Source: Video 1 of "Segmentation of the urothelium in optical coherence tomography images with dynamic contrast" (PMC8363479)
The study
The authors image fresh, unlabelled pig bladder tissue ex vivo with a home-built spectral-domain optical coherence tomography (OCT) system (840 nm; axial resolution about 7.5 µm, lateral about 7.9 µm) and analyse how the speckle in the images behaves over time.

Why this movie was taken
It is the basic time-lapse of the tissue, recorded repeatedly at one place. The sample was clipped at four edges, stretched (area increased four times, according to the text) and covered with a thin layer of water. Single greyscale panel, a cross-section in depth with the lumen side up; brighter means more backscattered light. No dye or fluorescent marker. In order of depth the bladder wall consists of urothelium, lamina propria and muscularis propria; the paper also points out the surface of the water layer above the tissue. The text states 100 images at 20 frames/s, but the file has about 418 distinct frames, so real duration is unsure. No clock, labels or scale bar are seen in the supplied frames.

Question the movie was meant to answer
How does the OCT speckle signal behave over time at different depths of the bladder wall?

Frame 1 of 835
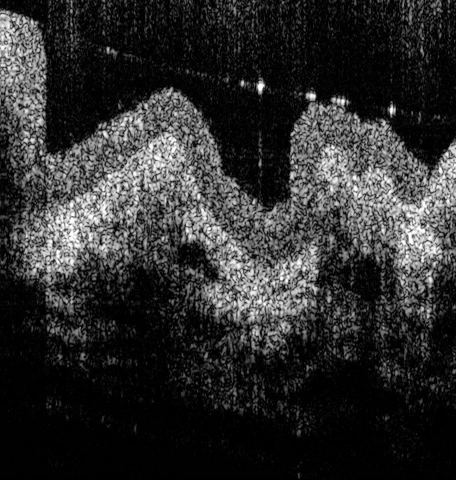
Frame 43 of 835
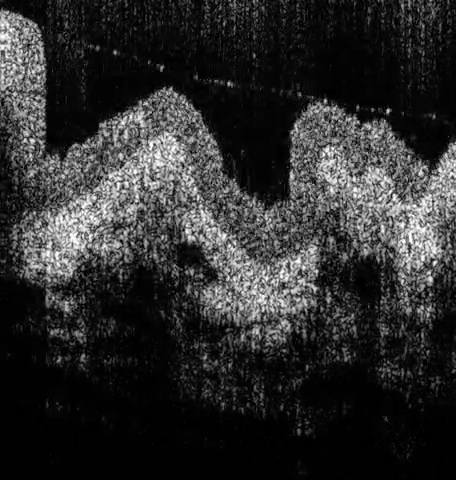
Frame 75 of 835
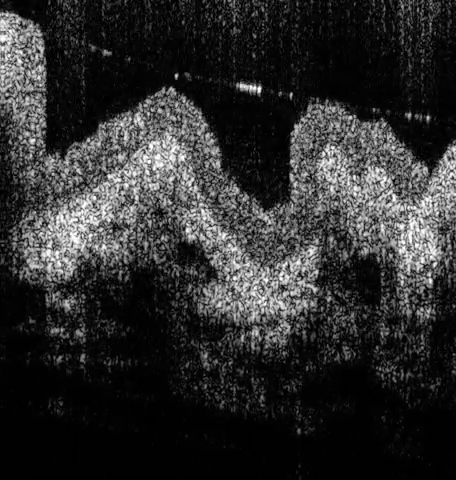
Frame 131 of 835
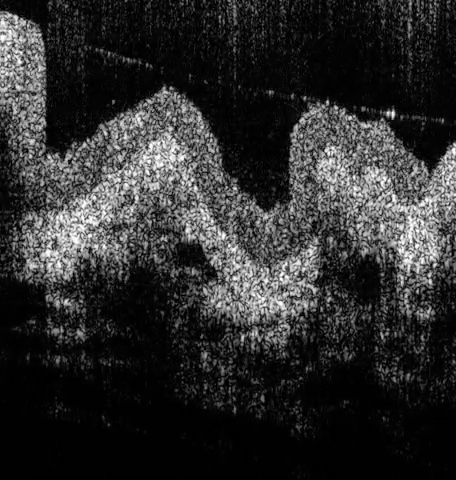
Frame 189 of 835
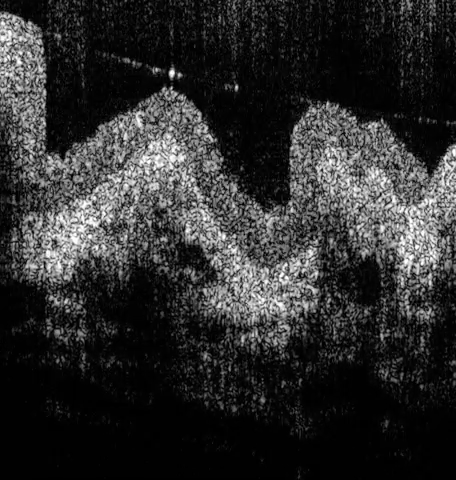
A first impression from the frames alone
Scatterer mobility drops sharply from urothelium to lamina propria. Seen: the mid-urothelium loses about half of its grain pattern per distinct frame, while the lamina propria keeps 0.90-0.97. This holds throughout apart from two jolts, with folds and thicknesses nearly unchanged. Known: speckle decorrelates when scatterers move relative to one another. Inference: cell contents are mobile and matrix scatterers are tethered, so speckle lifetime could map the cell-matrix border independently of brightness. Metabolic activity, thermal diffusion and water-driven motion are not separated.

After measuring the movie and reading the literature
Bladder lining shimmers while tissue beneath stays still
In one unlabelled scan of pig bladder wall, about half of the grain in most of the cell lining reshuffles between one frame and the next while the connective tissue beneath keeps its grain for tens of frames; the effect is real and is the main published result of the paper the movie comes from.

The cause of the motion cannot be tested in this material: there is no fixed, cooled or energy-depleted sample, no raw data and no second movie. What can be tested is whether the two layers really differ, and they do.

The bladder wall has a cellular lining, the urothelium, above a matrix-rich layer, the lamina propria. OCT shows both as grain, and grain changes when unresolved scatterers move relative to one another (established knowledge). In this one sample, all four lamina propria areas kept their grain better than all four main urothelium areas in 416 of 417 successive frame pairs; the one exception is a jolt. The lining is clearly lower in 350 of 356 image columns. Typical frame-to-frame correlation is 0.47-0.50 in three lining areas and 0.67 in the fourth, against 0.94-0.97 below.

Noise does not explain it: equally dim deep tissue keeps 0.93-0.94. Drift does not: shifts are almost all below 0.05 pixel. Compression has some effect but is far too weak. Scrambling the frames and re-encoding left the lamina propria at only 0.09-0.23. At the regular resets in the file, probably encoder key frames, the lamina propria still kept 0.86-0.95 and the main lining areas 0.28-0.61. Persistence in dark regions such as air is not trustworthy.

Some measurements limit the claim. The fold at the left edge, if it is urothelium, keeps 0.86. Motion peaks in mid-urothelium and is weaker near the surface. The change across the border takes about 12-13 pixels, so "sharply" is too strong. About 12% of lamina propria pixels lie below the reader's 0.90, and that layer too renews its grain by 100 frames.

Seen, then, is a difference in grain lifetime between layers. Moving cell contents are the best explanation; which structures move, whether matrix tethers the lower layer, and whether movement is active, thermal or water-driven are untested. Fixation abolishes such decay in mammary spheroids in another study, but that is a different tissue and a slower motion.

The finding is not new. The source paper describes this video in the same terms, plots autocorrelation by depth, decorrelation times and a variance map confined mostly to the urothelium, and segments the lining from two frames even where brightness shows no border. It also names the basement membrane and the possible dominance of Brownian motion. Only the gradual basal decline is left as unreported, and geometry could produce it.

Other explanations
(1) Noise in dimmer urothelium, about 2%: equally dim deep tissue keeps 0.93-0.94. (2) Compression holding LP still, about 2% as the whole cause: scrambled re-encoding and the periodic resets speak against it. For it: correlation is inflated somewhat in LP and clearly untrustworthy in dark areas, since air keeps 0.80 and falls to about 0.70 at resets. The real encoder settings are unknown. (3) Bulk motion or water ripple, about 2%: LP light crosses the same water, yet LP stays correlated; shifts are tiny. It does explain the jolts. (4) Water uptake or flow in the lining: possible contributor, untested; the paper saw the motion after water absorption. (5) Active transport versus thermal motion: undecidable here.

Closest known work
PMC8363479 (opened, read): same movie, finding, explanation and use. What is left as new: only my counts and the profile across the border. PMC11223688 (opened, passages): OCT autocorrelation separates motile from stationary scatterers in mammary spheroids; formalin-fixed ones show negligible further decay and blebbistatin lowers it. It supplies the kind of control missing here, but in another cell type, with about 5 s decay instead of milliseconds. PMC12041670 (opened, passages): OCT thickness of pig urothelium under osmotic stress; the passages returned do not deal with speckle lifetime.

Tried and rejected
Duplicate frames, drift, brightness/noise, compression by scrambled re-encoding with two codecs at 1.7-2.0 MB for 323 frames, near but not equal to the published 2 MB file. Correction to my first version: I said no marked periodicity; the spectrum of urothelial correlation showed none, but dips at an exact 125-kept-frame spacing exist and are small. Raw correlation without envelope removal makes the tissue surface look falsely stable, so it was replaced. A search for metabolic or fixation controls in urothelium found none.

